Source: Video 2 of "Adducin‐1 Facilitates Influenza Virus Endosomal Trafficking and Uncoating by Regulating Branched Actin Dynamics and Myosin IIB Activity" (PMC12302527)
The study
The authors knock out Adducin-1 (ADD1), a protein that caps and bundles actin filaments, in cultured cells, and test whether this affects the early steps of influenza A virus infection.

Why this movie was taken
It follows virus particles live, together with late endosomes. Pig kidney PK-15 cells express GFP-RAB7 (green, late endosome marker). Virus (swine H1N1 strain, MOI 50) is labelled with 605 nm quantum dots (red). Left half: wild-type (WT) cells; right half: ADD1 knockout (ADD1-KO) cells. Top row: control without virus; bottom row: with virus. The boxed area in each field is enlarged to its right (a, WT control; b, KO control; c, WT virus; d, KO virus). Confocal imaging at 1.5 h post-infection, one image every 5 s for about 5 min (61 frames); the printed clock runs from 00:00:00 to 00:04:55. Scale bars 10 µm.

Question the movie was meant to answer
Where are the virus particles relative to RAB7-positive endosomes, how do they move over these minutes, and does this differ between WT and ADD1-KO cells?

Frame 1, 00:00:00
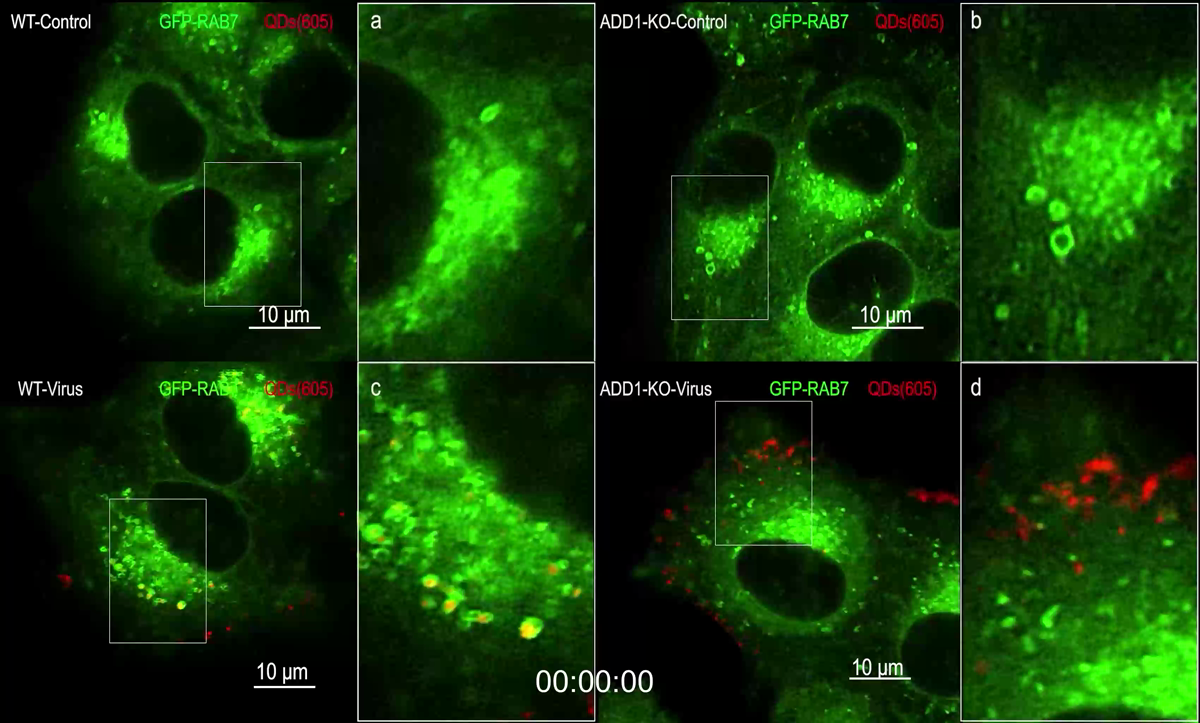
Influenza A virus binds sialic acid on the cell surface, enters by endocytosis or macropinocytosis, and rides endosomes that pass through the actin-rich cortex and then move inward, largely by dynein on microtubules. As these endosomes acidify and acquire RAB7, low pH triggers haemagglutinin to fuse the viral and endosomal membranes; all this is known from other work. ADD1 caps and bundles actin filaments, so the experiment asks whether its loss stalls virus before RAB7 compartments.

In both uninfected controls, late endosomes crowd beside the nucleus, so knockout cells still make and position RAB7 compartments; a few large RAB7-ringed vacuoles stand out in the knockout, though one field cannot show that this is typical. At 1.5 h, WT cells have already delivered much of their visible virus: quantum-dot signal sits within or against RAB7-ringed endosomes in the perinuclear cluster, with only a few particles left near the edge. In the ADD1-KO cell, virus instead gathers in clumps along the cell margin, mostly apart from RAB7, while the late endosomes by the nucleus look almost virus-free. This suggests an early block, but one optical plane cannot tell surface-bound virus from virus in vesicles just beneath the membrane.

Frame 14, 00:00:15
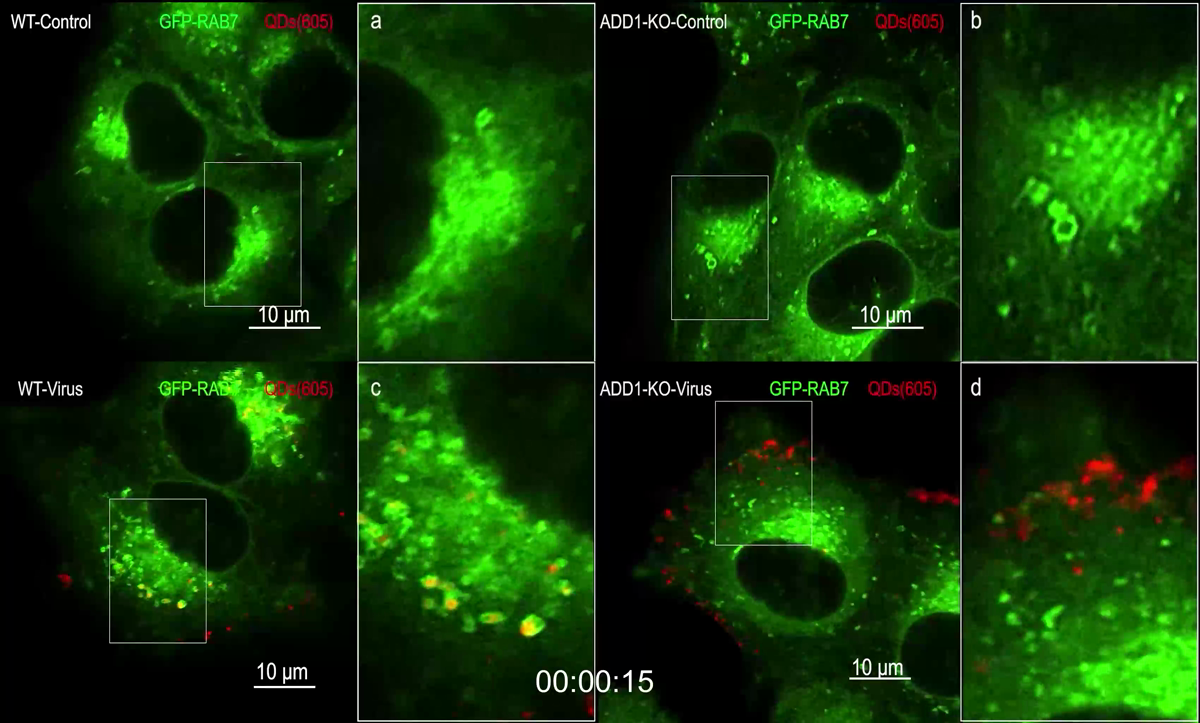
RAB7 endosomes are mobile in both genotypes on a scale of seconds, while most of the virus in the knockout cell stays where it was. In the infected ADD1-KO cell, small RAB7 vesicles between the margin and the nucleus shift and rearrange within 15 s, yet the peripheral virus clumps keep nearly the same outline, and none visibly moves inward or gains a RAB7 ring. That argues against a general freeze of late-endosome movement and fits virus held at or just under the surface, though 15 s is short for judging transport.

In the WT cell, the larger RAB7 endosomes at the edge of the cluster hold onto their quantum-dot cargo as they jostle over short distances, so label and compartment behave as one unit. This does not show whether fusion has occurred, since the dots could stay behind after the genome leaves.

In the uninfected knockout, the large RAB7-ringed vacuole and its neighbour come into closer contact but remain distinct; this could be docking or chance contact, not demonstrated fusion.

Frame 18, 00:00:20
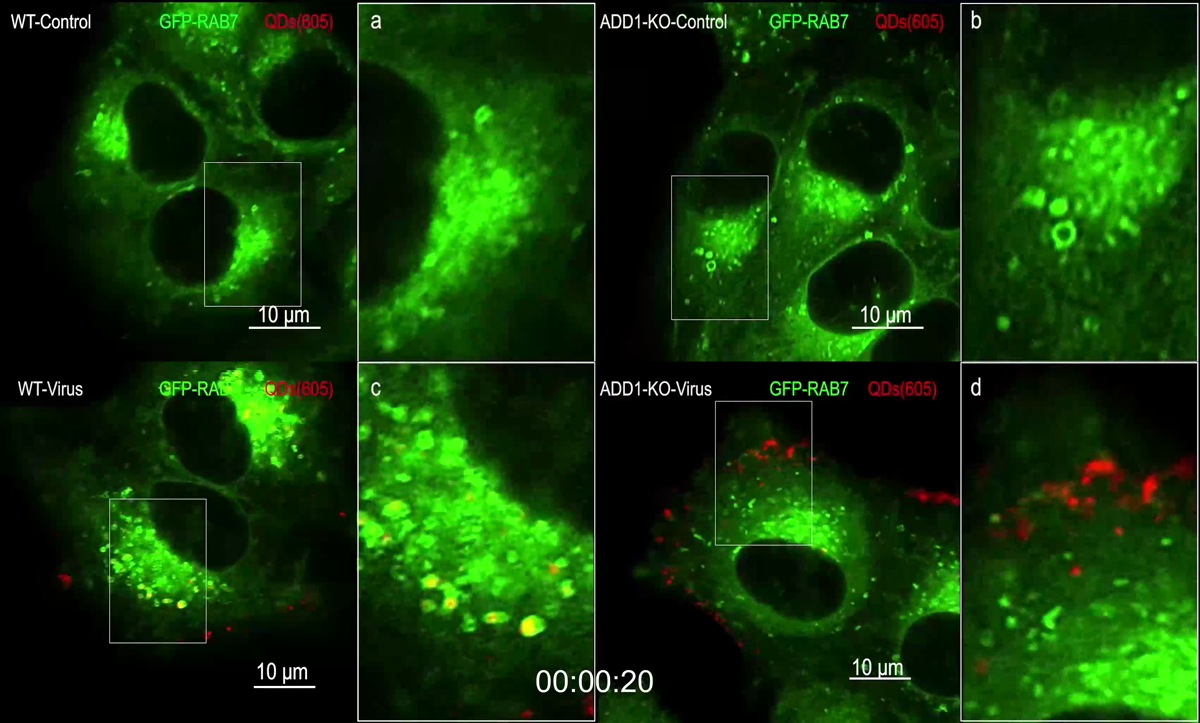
The virus-carrying late endosomes in the WT cell hold their cargo for another 5 s: those at the outer edge of the cluster keep both their RAB7 and their quantum-dot signal and barely move, as expected for compartments tethered or pausing between motor-driven runs. RAB7 looks brighter across the whole cluster and in the neighbouring cell at once, more likely a focus or display change than new RAB7 recruitment, so the weaker-looking virus label there should not be read as virus loss.

In the ADD1-KO cell, the marginal virus clumps and the lone particle just inside them hold their positions while nearby RAB7 vesicles shift and change shape. A RAB7 spot now overlaps one virus patch, but a single overlap could be chance and does not show delivery.

In the uninfected knockout, the large vacuole and its neighbour remain separate and look slightly less tightly apposed, favouring transient contact over fusion so far.

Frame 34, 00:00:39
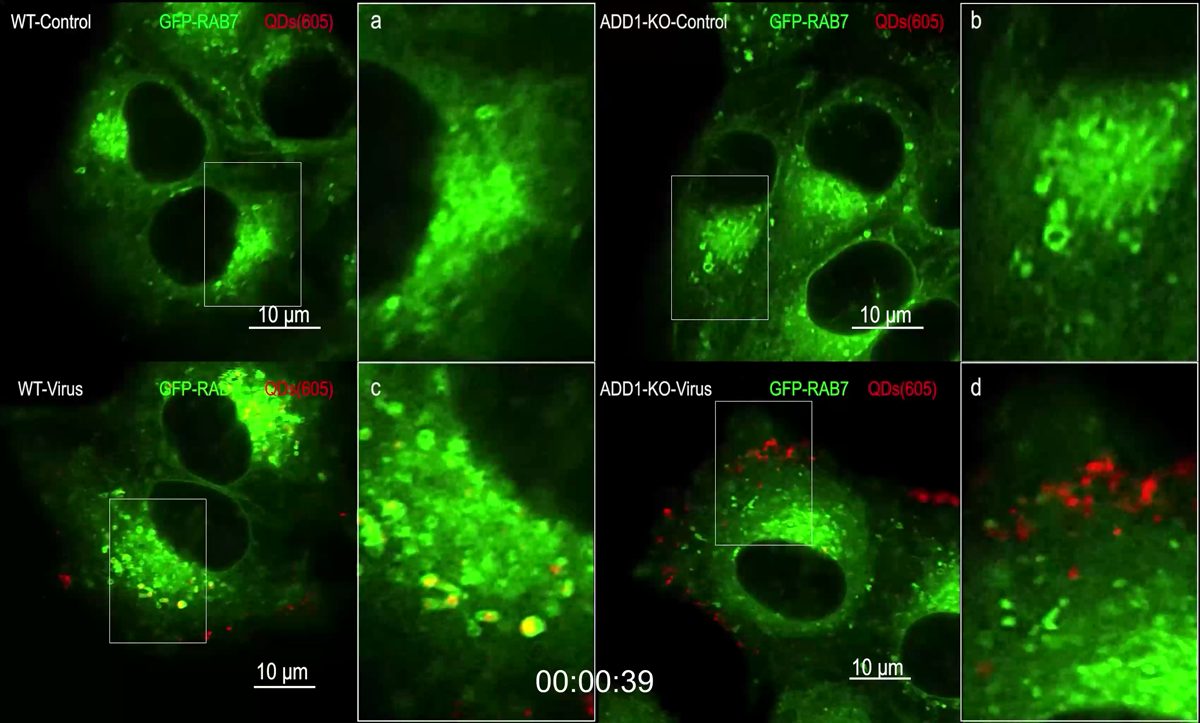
Virus in the ADD1-KO cell still makes no net inward progress over these 19 s. The marginal clumps break up into more separate spots and shift locally, but the band stays at the cell edge, and the lone particle inside it moves well under a micrometre. Dynein-driven cargo, which in other work runs at around 1 µm/s, could have crossed several micrometres in this time. The particles are therefore probably held at the membrane or in cortical actin, or not yet coupled to motors. The regrouping could be membrane ruffling, cortical motion or a small focus shift.

In the WT cell, virus-loaded RAB7 endosomes at the cluster's outer edge rearrange slightly but keep their cargo, and the brightest hardly moves, consistent with tethering or pausing.

In the uninfected knockout, the large vacuole and its neighbour separate clearly, then press together again without visibly merging. This repeated contact shows that these late endosomes remain mobile without ADD1; docking is possible, fusion unproven.

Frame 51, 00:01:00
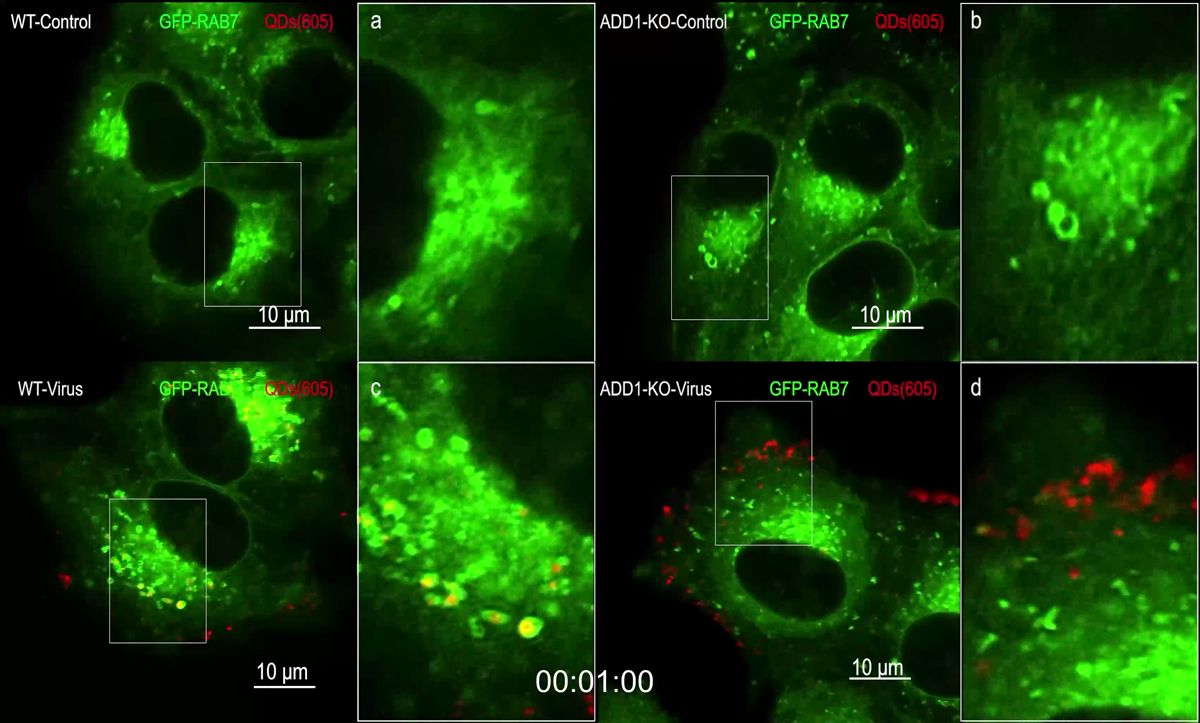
Retention at the margin continues in the ADD1-KO cell: over another 21 s the virus clumps shift and regroup locally, but the band does not advance toward the nucleus. The lone particle inside it stays visible throughout and ends within about 0.2 µm of where it was, so it is neither delivered nor lost. A RAB7 spot at the margin slides about 0.7 µm along the edge until it lies over a virus patch and keeps overlapping it from about 00:44. This could be a late endosome touching the patch, containing some of the virus, or lying above it, so transfer is not shown. Small RAB7 vesicles nearby keep rearranging, so their motility is not what is missing.

In the WT cell, endosomes at the cluster's outer edge keep their virus and barely move, as expected for cargo that has already arrived.

In the uninfected knockout, the large vacuoles shift about 1 µm toward the cluster and press together, with separate rings still visible. A smaller RAB7 ring also becomes clearer in the uninfected WT cell, so ringed compartments are not unique to the knockout.

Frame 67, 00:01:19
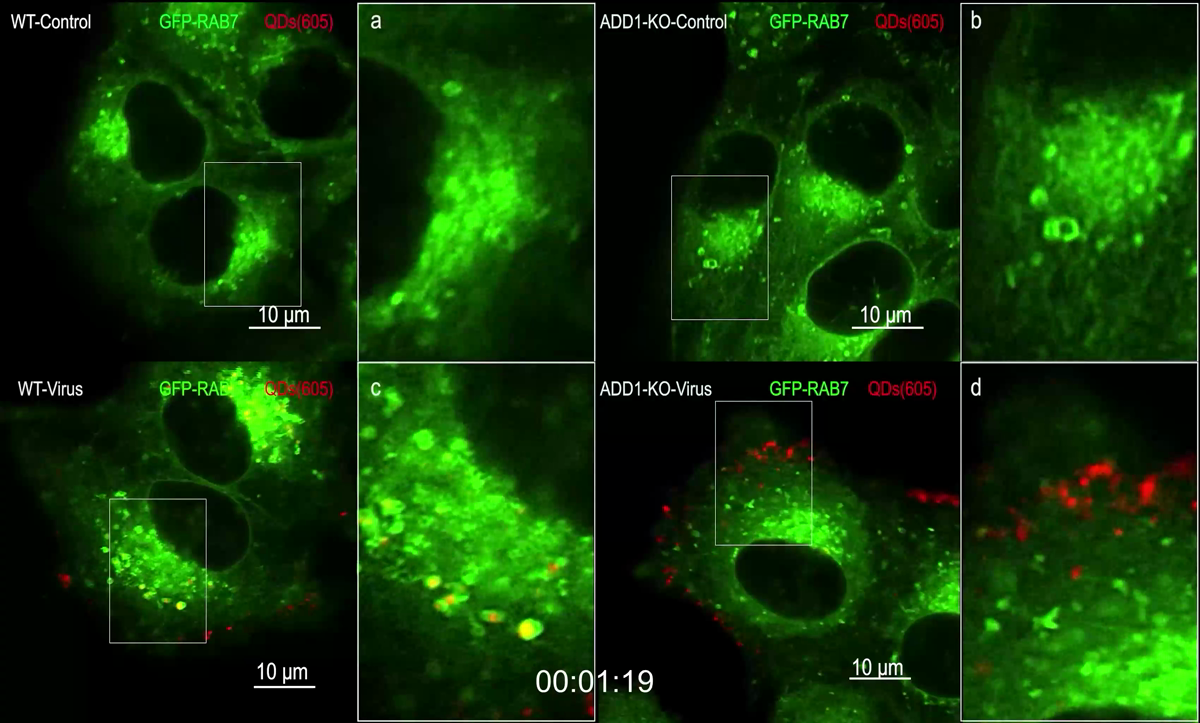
A late endosome in the uninfected WT cell makes this interval's clearest move. A RAB7-ringed body that had hovered just outside the perinuclear cluster begins to drift, then covers about 1.5 µm toward the nuclear edge between consecutive images at 01:14 and 01:19. Such a sudden, directed step is probably a microtubule-motor run.

Virus in the ADD1-KO cell shows nothing comparable: over 19 s the clumps reshape locally without advancing toward the nucleus, and the lone particle inside the band stays in view within about 0.2 µm of its place. The RAB7 spot on the marginal virus patch dims somewhat but still overlaps it, so this contact now outlasts a brief passing encounter, although one optical plane cannot show that the virus is inside.

In the WT cell, late endosomes at the outer edge of the cluster shift slightly with their virus cargo, and the brightest stays put, so label and compartment are still coupled.

In the uninfected knockout, the two large vacuoles pivot around each other from a diagonal to a side-by-side arrangement while a wall still divides their lumens. Their continued contact while turning strengthens the case for tethering or docking; full fusion has not occurred.

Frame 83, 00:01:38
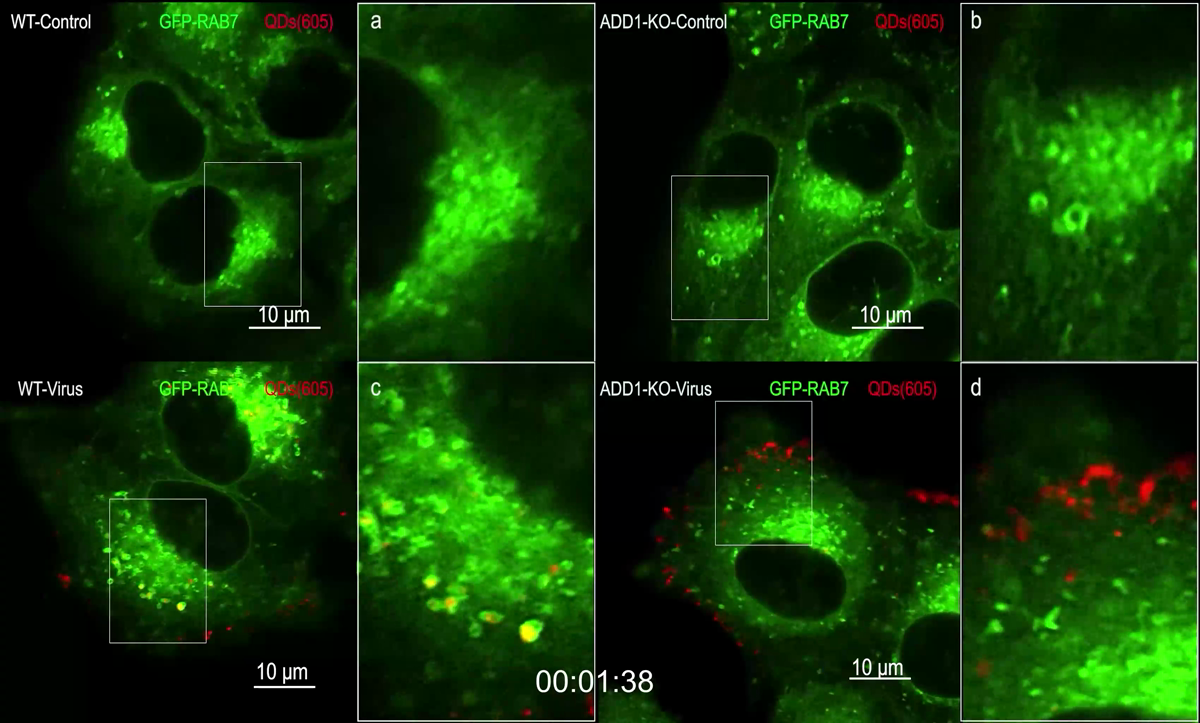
The RAB7 body that set off in the uninfected WT cell completes its run: it covers about another 1.1 µm by 01:24, then settles beside the nuclear edge and moves little. A fast stretch followed by a stop fits a motor run ending in tethering or pausing.

Virus in the ADD1-KO cell stays confined to the margin for another 19 s. The clumps change outline, but none advances toward the nucleus. The lone particle inside the band, slightly dimmer, drifts only about half a micrometre, mostly sideways. That fits local jiggling within cortical actin or a vesicle without engaged motors better than a dynein-driven run. The RAB7 spot on the marginal patch still overlaps its virus signal and shifts only slightly.

In the WT cell, the virus-loaded endosomes at the cluster's outer edge keep their cargo and nearly their spacing, so this population still looks parked after delivery.

In the uninfected knockout, one of the paired vacuoles loses its visible lumen over several seconds and becomes a bump on its partner, which keeps a clear ring. The bump then swings beneath that ring. Since the surviving ring does not enlarge, the smaller vacuole probably tilted out of the focal plane or shrank; fusion is possible but not established.

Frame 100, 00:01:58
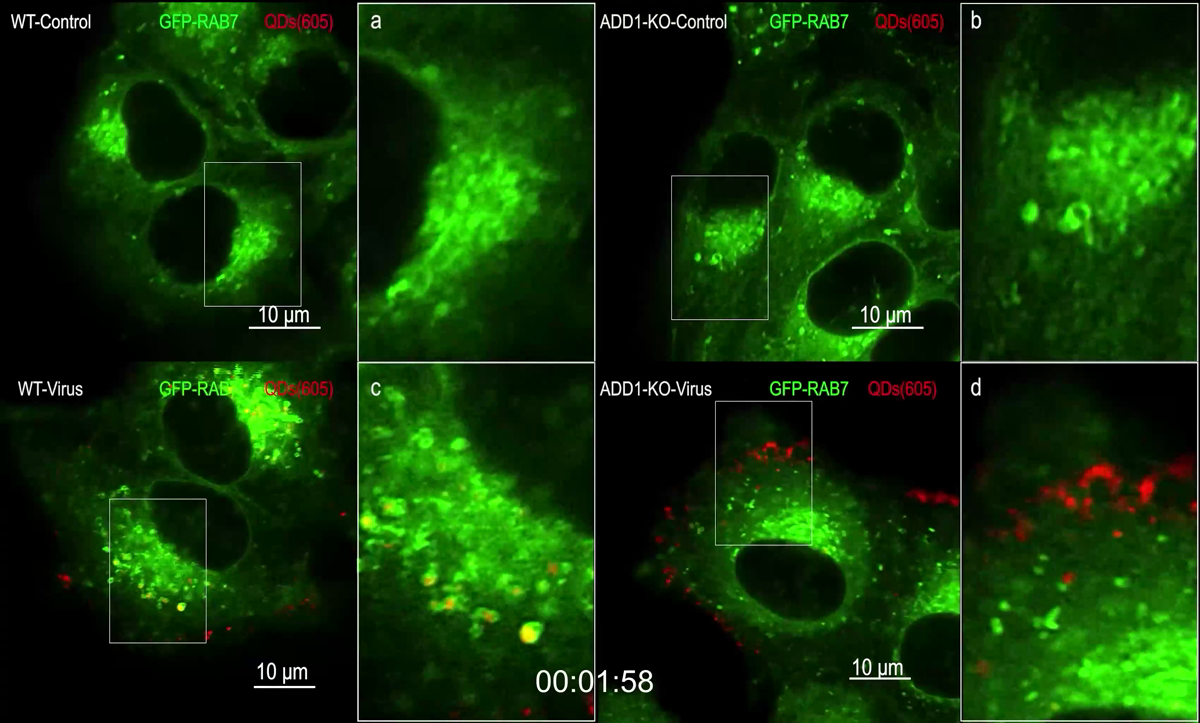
A late endosome now meets the stalled virus in the ADD1-KO cell. A small RAB7 vesicle deeper in closes on the lone particle and by 01:54–01:58 lies against it, about 0.6 µm between centres. The particle itself keeps its place to within a fraction of a micrometre, so RAB7 vesicles can reach it, and contact alone does not carry it inward. At the margin the RAB7 spot overlaps its virus patch until 01:44, then slips off and is gone by 01:54 while the virus stays; that long contact therefore left no lasting RAB7 on the patch. The clumps otherwise sharpen into arches and spots along the same band.

In the WT cell, the brightest virus-loaded endosome stays parked and its neighbours only jostle, all still carrying label.

In the uninfected WT cell, RAB7 endosomes in the tail of the cluster beside the nucleus draw into elongated files by the end. This probably reflects alignment or tubulation along microtubules, which are not labelled here.

In the uninfected knockout, the surviving vacuole keeps its open lumen without obvious enlargement. The compact RAB7 body beside it dims at 01:44 and is clear again within 5–10 s, as expected for a brief excursion through the focal plane; fusion remains unproven.

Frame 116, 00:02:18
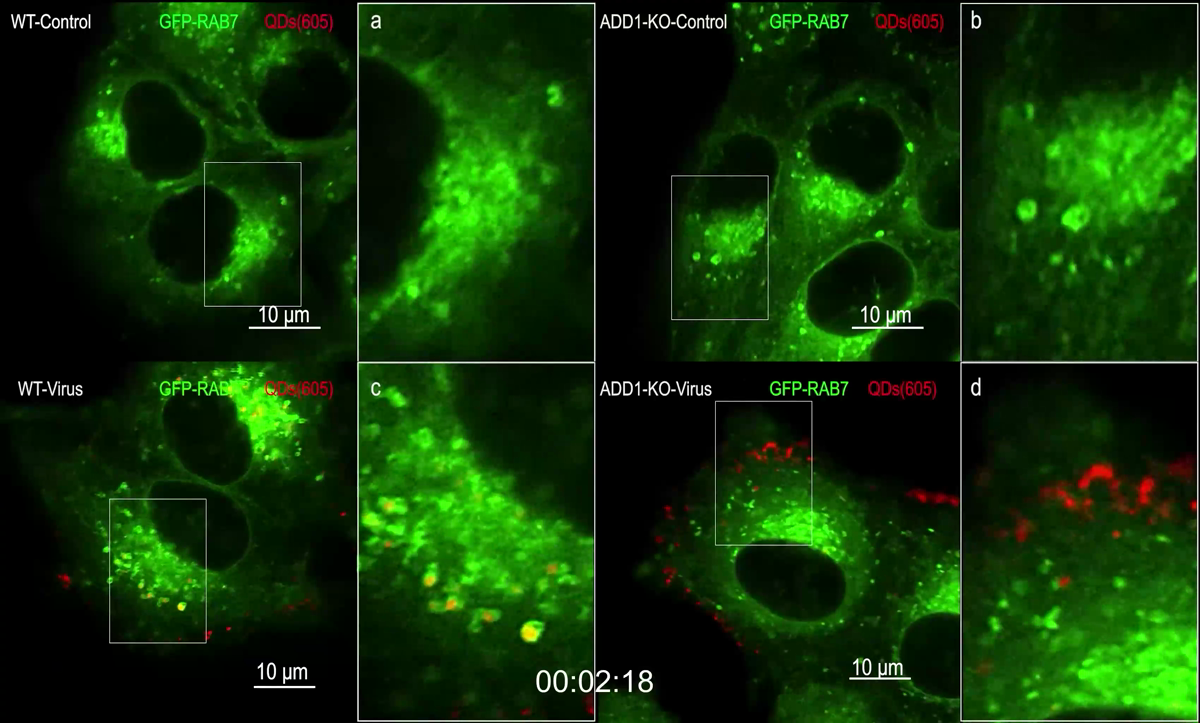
Contact without transport continues in the ADD1-KO cell. The RAB7 vesicle stays against the lone virus particle for the whole 20 s, about 0.6 µm between centres, yet the particle shifts only about 0.3 µm and no RAB7 ring forms around it. That makes a chance crossing less likely and suggests brief tethering or a shared cortical pocket, not productive transfer. The marginal clumps keep their arch-and-spot pattern; the lengthening pause favours sustained confinement over a brief rest between motor runs, but does not reveal whether the particles have been internalised.

In the WT cell, virus-loaded late endosomes at the cluster's outer edge nearly keep their spacing and still carry label, so their cargo remains parked.

In the uninfected WT cell, RAB7 bodies become visible a few micrometres outside the cluster, briefly look elongated, then compact into a bright pair. They may have moved outward or entered the focal plane; no continuous track shows their origin. The files in the cluster's tail become shorter and more vesicular, so that alignment was transient.

In the uninfected knockout, the vacuole's lumen narrows as the bright lobe attached to it turns across the ring, while the separate compact body beside it shows a faint lumen, giving no support for their fusion.

